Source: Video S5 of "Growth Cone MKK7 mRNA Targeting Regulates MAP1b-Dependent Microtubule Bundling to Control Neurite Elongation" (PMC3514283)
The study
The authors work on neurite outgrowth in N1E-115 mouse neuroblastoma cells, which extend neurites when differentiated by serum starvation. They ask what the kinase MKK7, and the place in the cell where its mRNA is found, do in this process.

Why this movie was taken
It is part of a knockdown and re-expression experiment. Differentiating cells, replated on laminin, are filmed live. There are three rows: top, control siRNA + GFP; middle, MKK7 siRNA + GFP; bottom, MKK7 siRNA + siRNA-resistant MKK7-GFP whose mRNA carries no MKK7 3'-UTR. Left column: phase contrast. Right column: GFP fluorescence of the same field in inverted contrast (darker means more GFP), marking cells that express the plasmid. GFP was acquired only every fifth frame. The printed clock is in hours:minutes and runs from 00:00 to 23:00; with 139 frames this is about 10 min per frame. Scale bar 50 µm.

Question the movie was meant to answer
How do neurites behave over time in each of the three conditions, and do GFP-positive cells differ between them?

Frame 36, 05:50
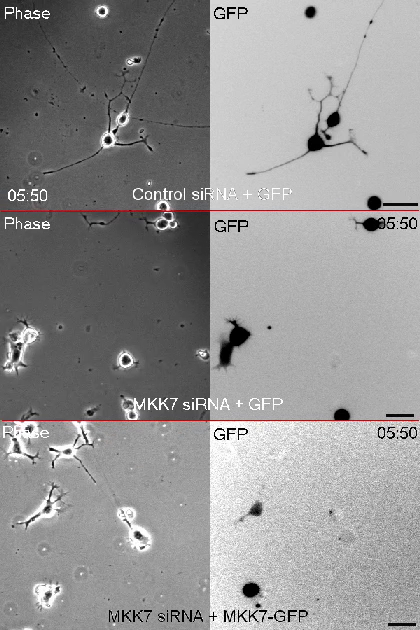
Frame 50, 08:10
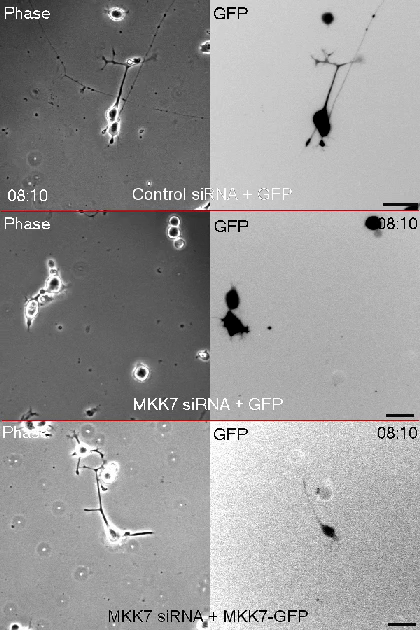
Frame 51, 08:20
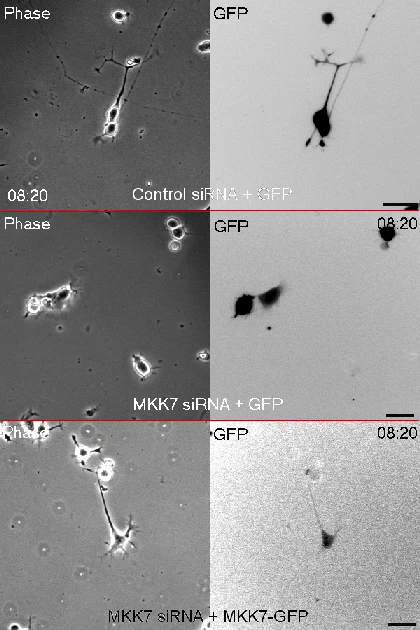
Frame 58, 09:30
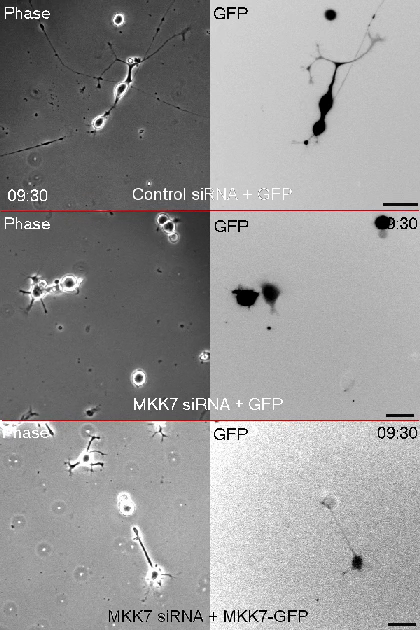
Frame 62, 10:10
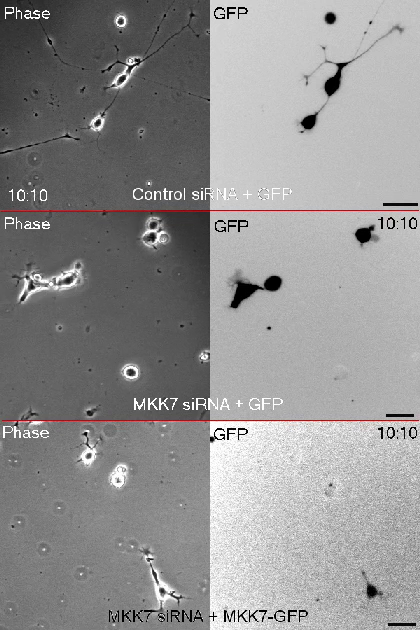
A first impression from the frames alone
The MKK7-GFP cell's first lasting neurite appears when its tip is next to neighbouring cells. Seen: until about 06:00 this cell makes and loses processes much like a knockdown cell. From about 06:30 to 07:10 a process reaches up to GFP-negative neighbours, and through about 09:10 its far end stays beside rounded cells while the soma moves away and draws the neurite out. Inference: anchorage to another cell, or to matrix those cells laid down, may have started the long-lived shaft. That is an alternative to MKK7 protein finally accumulating to a rescuing level. Later tip-driven growth after 10:10 occurs after release, so contact could explain only the onset.

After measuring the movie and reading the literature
One neurite drawn out while touching neighbours
In one rescued nerve-like cell, the first long projection formed while its tip was at or near neighbouring cells and the cell body crawled away, shrank by about half when the last contact broke, and then regrew without touching anything; whether contact caused any of this was not tested.

Did neighbours help the rescued cell make its first long neurite? The deciding tests, isolated cells and blind lifetime scoring in each condition, cannot be run on these files. What follows is one cell, with one repeat.

For six hours the cell, which carries MKK7-GFP without the 3'-UTR, wandered alone and kept replacing short processes. A new process was already 66 µm long with its tip free at 06:30, and met a neighbour's processes at 06:40. Over the next 40 minutes the tip moved only about 12 µm while the soma crawled about 49 µm, and the shaft reached 120 µm. This looks like towing.

Contact was not continuous. The tip let go at 07:30; a rounded doublet then lay against the shaft from 07:40 to 09:20, without net growth. When that contact broke, the neurite shrank from 101 to 55 µm in 30 minutes, then regrew to 100 µm by 10:30 in open field, mainly by tip advance. It became longer still, though it also shortened again later.

Several measurements go against contact as the cause. The process began first. It lengthened at about the same rate free (0.85 µm/min), in contact (0.95) and free again (1.1). Two of two scored control onsets had free tips, a knockdown cell also held a free-tipped process for a while, and knockdown cells touching others almost constantly made no lasting long neurite. Contact is neither necessary nor sufficient.

On the other side, the 3'-UTR1 cell in Video S6 starts its lasting neurite attached to a cluster while its soma withdraws, and a GFP-negative cell trailed a thread of about 200 µm as it left a neighbour, though its onset and owner are unclear. The first reader's rival, MKK7 building up, finds no support: soma GFP is flat then falls across onset, with saturation, bleaching and focus as limits.

The paper reports partial, less stable rescue; in the passages and Figs 4, 5 and S8 that I examined it does not score contact. Figs S7 and S9-S11, fixed cells of the same rescue, were not opened. Its discussion of growth-cone adhesion concerns localised mRNA. That pulling can start neurites which then grow by their own growth cones is long established.

I judge the event real and the towing geometry seen; the causal role of contact is close to even with coincidence. Its use is as a caution: in crowded rescue movies, separate towed shafts from self-grown ones.

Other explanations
1) Cell-autonomous slow or partial rescue, contact coincidental in a crowded field (0.43). For: process predates contact, same elongation rate with and without contact, free regrowth; population partial rescue in Fig 5E. Against: elongation with the tip held, half the length lost at release, 1 repeat. This is nearly level with the preferred reading.

2) Rising MKK7-GFP crossing a threshold (0.05). Against: GFP flat then falling through onset, 1 cell; a rise hidden by bleaching or saturation is not excluded and active MKK7 was not measured.

3) Matrix or trail left by neighbours rather than the cells (0.05). Cannot be seen in phase; regrowth at 09:50-10:30 had no visible neighbour.

4) Artefact (0.02). Phase frames all distinct; neurite also seen in GFP 06:40-09:20. Some 'contact' may be passage beneath rounded cells in projection.

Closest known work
PMC4532915 (opened, passages read), nearest: review of 'towing' by a migrating target cell (Weiss) and of pulling experiments (Bray 1984, Chada 1997, Lamoureux 2002) that start neurites de novo, specify axons, and leave processes able to elongate by a growth cone. Same: attached end, elongation under pull, later growth-cone growth. Different, and all that is left as new: a chance, uncontrolled example in MKK7 knockdown-rescue N1E-115 cells (2 cells in two movies).

PMC3514283 (source, opened, passages read): unstable MKK7-knockdown neurites and partial rescue; no contact analysis found.

PMC3335126 (opened, passages read): migration and neurite regrowth in PC12 wound assays; not contact towing.

PMC3310070 (not opened, search opening only): geometry and axonal polarity; not the same.

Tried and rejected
Automatic tracking of the doublet jumped to another cell after frame 53; later positions were read by eye from zooms. MKK7-GFP accumulation tested, no rise found. Contact as a requirement rejected by free-tipped control cells; contact as sufficient rejected by knockdown cells in contact. Contact speeding elongation rejected in this cell: 0.85, 0.95 and 1.1 µm/min free, in contact, free. Video S9 too sparsely sampled. Searches found no direct report of contact-started neurites in N1E-115 or MKK7 work.

